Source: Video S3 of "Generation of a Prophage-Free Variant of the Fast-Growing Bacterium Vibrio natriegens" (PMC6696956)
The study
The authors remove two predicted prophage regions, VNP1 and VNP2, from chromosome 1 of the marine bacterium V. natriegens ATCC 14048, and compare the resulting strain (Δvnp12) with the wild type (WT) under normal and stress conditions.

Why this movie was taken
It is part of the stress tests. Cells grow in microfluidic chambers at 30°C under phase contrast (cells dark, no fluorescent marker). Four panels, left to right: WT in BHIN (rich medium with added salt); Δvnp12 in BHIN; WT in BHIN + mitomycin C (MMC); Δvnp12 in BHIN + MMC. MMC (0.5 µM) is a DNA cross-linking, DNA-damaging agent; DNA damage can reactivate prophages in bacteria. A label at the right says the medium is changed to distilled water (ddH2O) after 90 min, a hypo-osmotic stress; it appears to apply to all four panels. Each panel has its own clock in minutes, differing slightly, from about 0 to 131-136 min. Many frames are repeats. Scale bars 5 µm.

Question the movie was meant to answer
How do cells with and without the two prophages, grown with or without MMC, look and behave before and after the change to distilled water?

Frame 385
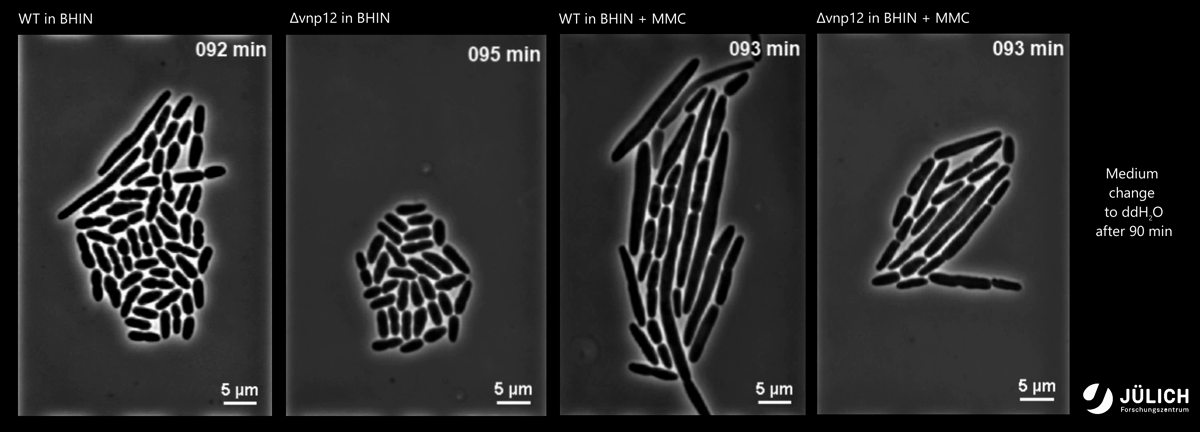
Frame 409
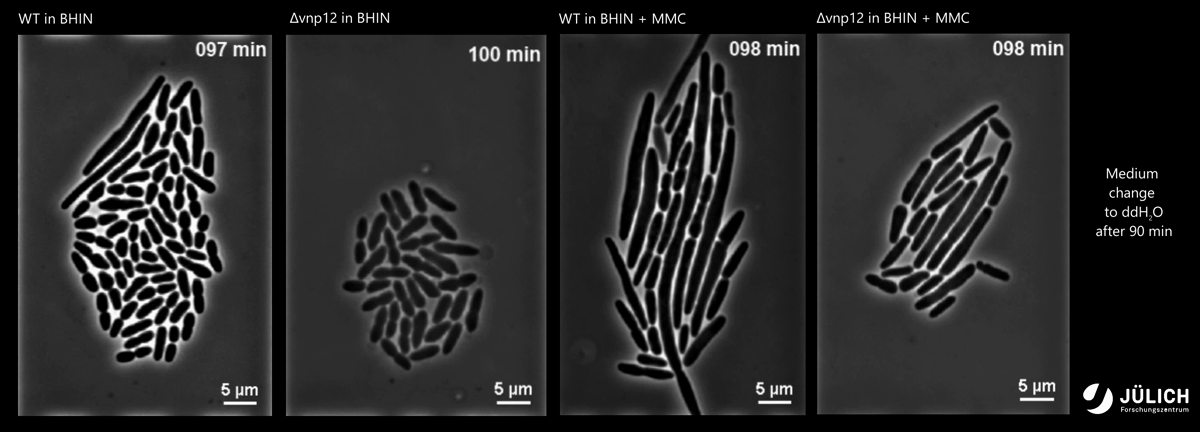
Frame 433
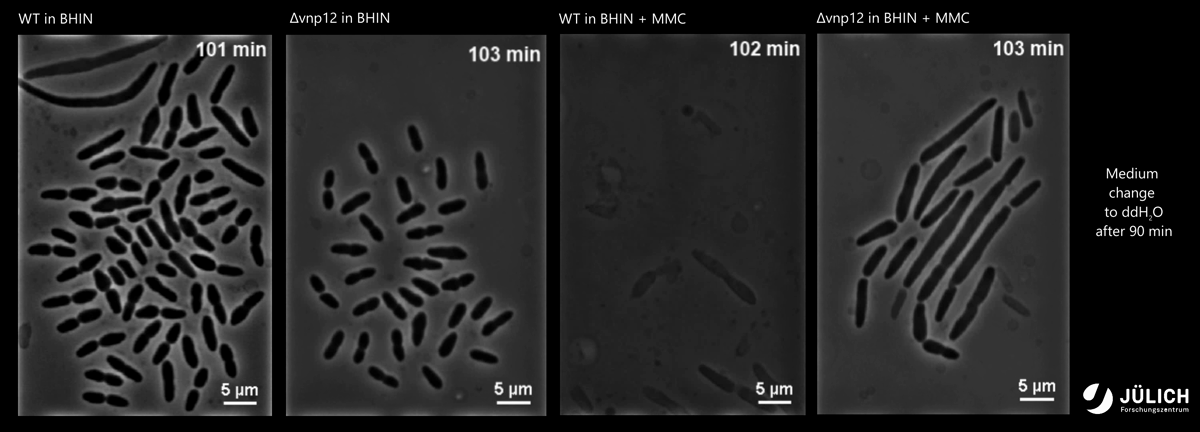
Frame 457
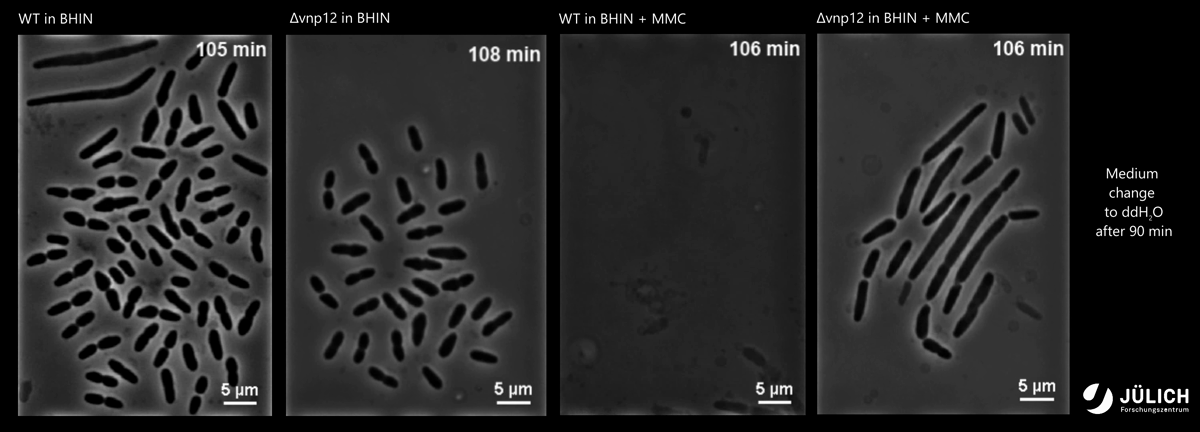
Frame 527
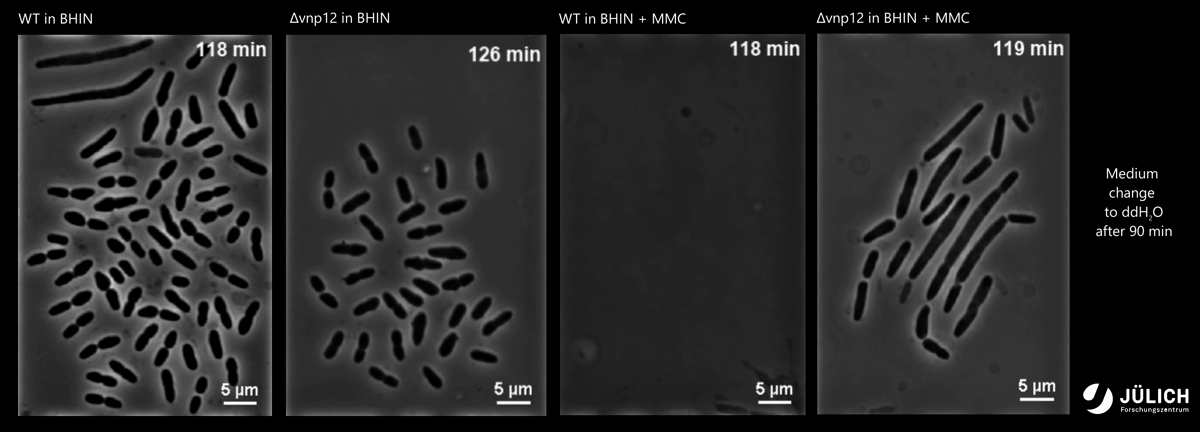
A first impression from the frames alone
Colonies expand rapidly in water, then cells freeze in place for many minutes. Seen: packed colonies open into separated cells within one or two imaging steps (about 98-103 min) while roughly keeping their layout; a gap opens near the Δvnp12 colony centre. Cells then hold their positions almost motionless to about 118-126 min, without drifting like free particles. Growth cannot act this fast. Inference: cells may sit in a charged extracellular matrix that swells as salt is removed and then holds them, or negatively charged surfaces may repel at low ionic strength while the chamber ceiling pins the cells. A change in chamber height or a flow pulse is another possibility. The first idea would mean a very young microcolony already has a hidden gel.

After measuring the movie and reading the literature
Bacterial colonies spread, then freeze, in water
When salty medium was replaced by distilled water, one colony of 34 prophage-free Vibrio natriegens cells swelled and then spread to about twice its area within about two minutes without losing a cell, and its cells then stayed put for over 20 minutes; a wild-type colony spread too, but mostly by swelling.

The tests that would settle cause could not be run: there is no isotonic salt-free medium, bead, matrix stain or mutant, and one chamber per condition. Part of the evidence also goes against the first reading. Spreading clearly beyond cell swelling is shown in one of the three colonies that keep cells.

Vibrio natriegens lives in salt, so distilled water should make its cells swell. In the untreated prophage-free colony, 34 of 34 cells remain through the switch. Between 98 and 100 min their area and the colony's spread both grow by about a quarter and packing is unchanged: ordinary osmotic swelling. In the next image, about two minutes later, cell area has risen another fifth but the colony outline has doubled. Movement is outward in 33 of 34 cells, and 69 of 83 neighbouring pairs separate more than swelling would give. Removing nine uncertain links does not change this.

Wild type is less striking. Its first step is fully matched by swelling (78 of 151 pairs above it, as before the switch) and runs mainly in one direction; a small excess follows, 83 of 127 pairs and then 89 of 123. In drug-treated prophage-free cells packing falls, but the few pairs that could be linked give no support (10 of 18, 2 of 7). Automatic linking may understate both.

Afterwards cells shrink part-way and stop. Relative shifts are about 0.04 um over 23-28 min in 34 of 34 prophage-free and 67 of 69 wild-type cells, whereas few-cell colonies before the switch often slid and turned between images. The freeze is seen; its cause is not. Cells remain about a tenth wider in a shallow chamber, so wedging or adhesion suffices.

Swollen surface polymer or unscreened charge is the leading inference for the excess spreading, at less than even odds. A uniform gel fits poorly: gaps are very unequal, the hole is off-centre, and all strains carry cpsA mutations that the authors link to capsule or LPS loss. A pressure or chamber-height pulse remains a serious rival, as does a brief overshoot in swelling.

The paper pictures the opened colonies in Fig. 3B but discusses only lysis. The nearest opened work shows matrix-driven passive swelling of mature V. cholerae biofilms. What is left as new is a cell-by-cell description of one young colony, found in none of ten literature searches.

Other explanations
1) Cell swelling only, with an unseen overshoot between images: 0.2. For: explains WT's first step and Δvnp12's first step. Against, Δvnp12: filling the 102-min hull at packing 0.47 needs about 464 um2 of cell, 1.7 times the 272 um2 seen.
2) Flow or pressure pulse, or PDMS chamber deformation, at the switch: 0.27. For: WT stretches mainly in one axis (1.27/1.04), R2 0.72 with 2.3 um residuals and an off-centre hole in Δvnp12; timing and pressure not documented. Against: Δvnp12 diverges in both axes with 1.3 um net move. Flow direction in these panels is not stated, so alignment could not be tested.
3) Salt-gradient motion (diffusiophoresis): 0.06. Established theory predicts negative particles in NaCl move toward salt, compressing the colony; not measured.
4) Lysate or DNA pushing cells: 0.04 for Δvnp12 (34 of 34 kept); possible in WT and MMC panels, where ghosts or debris are seen.
5) Display or splice artefact: 0.01.
Freeze: wedging or adhesion is at least as good as a gel.

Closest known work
Nearest: PMC5569112 (opened, passages): V. cholerae colony biofilms moved to liquid medium at 4 C, without growth, widen 16%; EPS-less ones do not. Same: passive spreading of a Vibrio community on an osmotic change. Differs: days-old biofilm, overnight, tested with mutants.
PMC12934947 (opened, passages): B. subtilis biofilms in deionised water swell and hold together, or dissolve without EPS. Same: water-driven swelling. Differs: mature, macroscopic, mainly height.
PMC8117528 (opened, keyword passages): anchored colanic acid resists sedimentation in E. coli; no salt or water step in the passages read.
PMC6696956 (source, opened): pictures it without comment.
Left as new: cell-by-cell description in one ~100-min monolayer; no mechanism.

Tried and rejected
Earlier wording that three panels expand beyond swelling: withdrawn after pairwise tests. Automatic matching linked 20 of 34 Δvnp12 cells at 100-102 min, giving a more one-directional 1.26/1.03; it is gated towards small residuals, so hand links are used, but it counts against isotropy. The same gating may understate WT (61 of 71 and 58 of 73 linked) and Δvnp12+MMC (16 of 23 and 10 of 21). Uniform proportional dilation: only partly holds (radius-displacement correlation 0.45). Watershed segmentation over-split cells; only Rg and mask totals kept. WT hulls in a check are inflated by edge objects and clipped. The (426,168) bead fails as a fiducial at frame 421 when a cell lies beside it. Stillness of Δvnp12 after frame 541 is a repeated image.

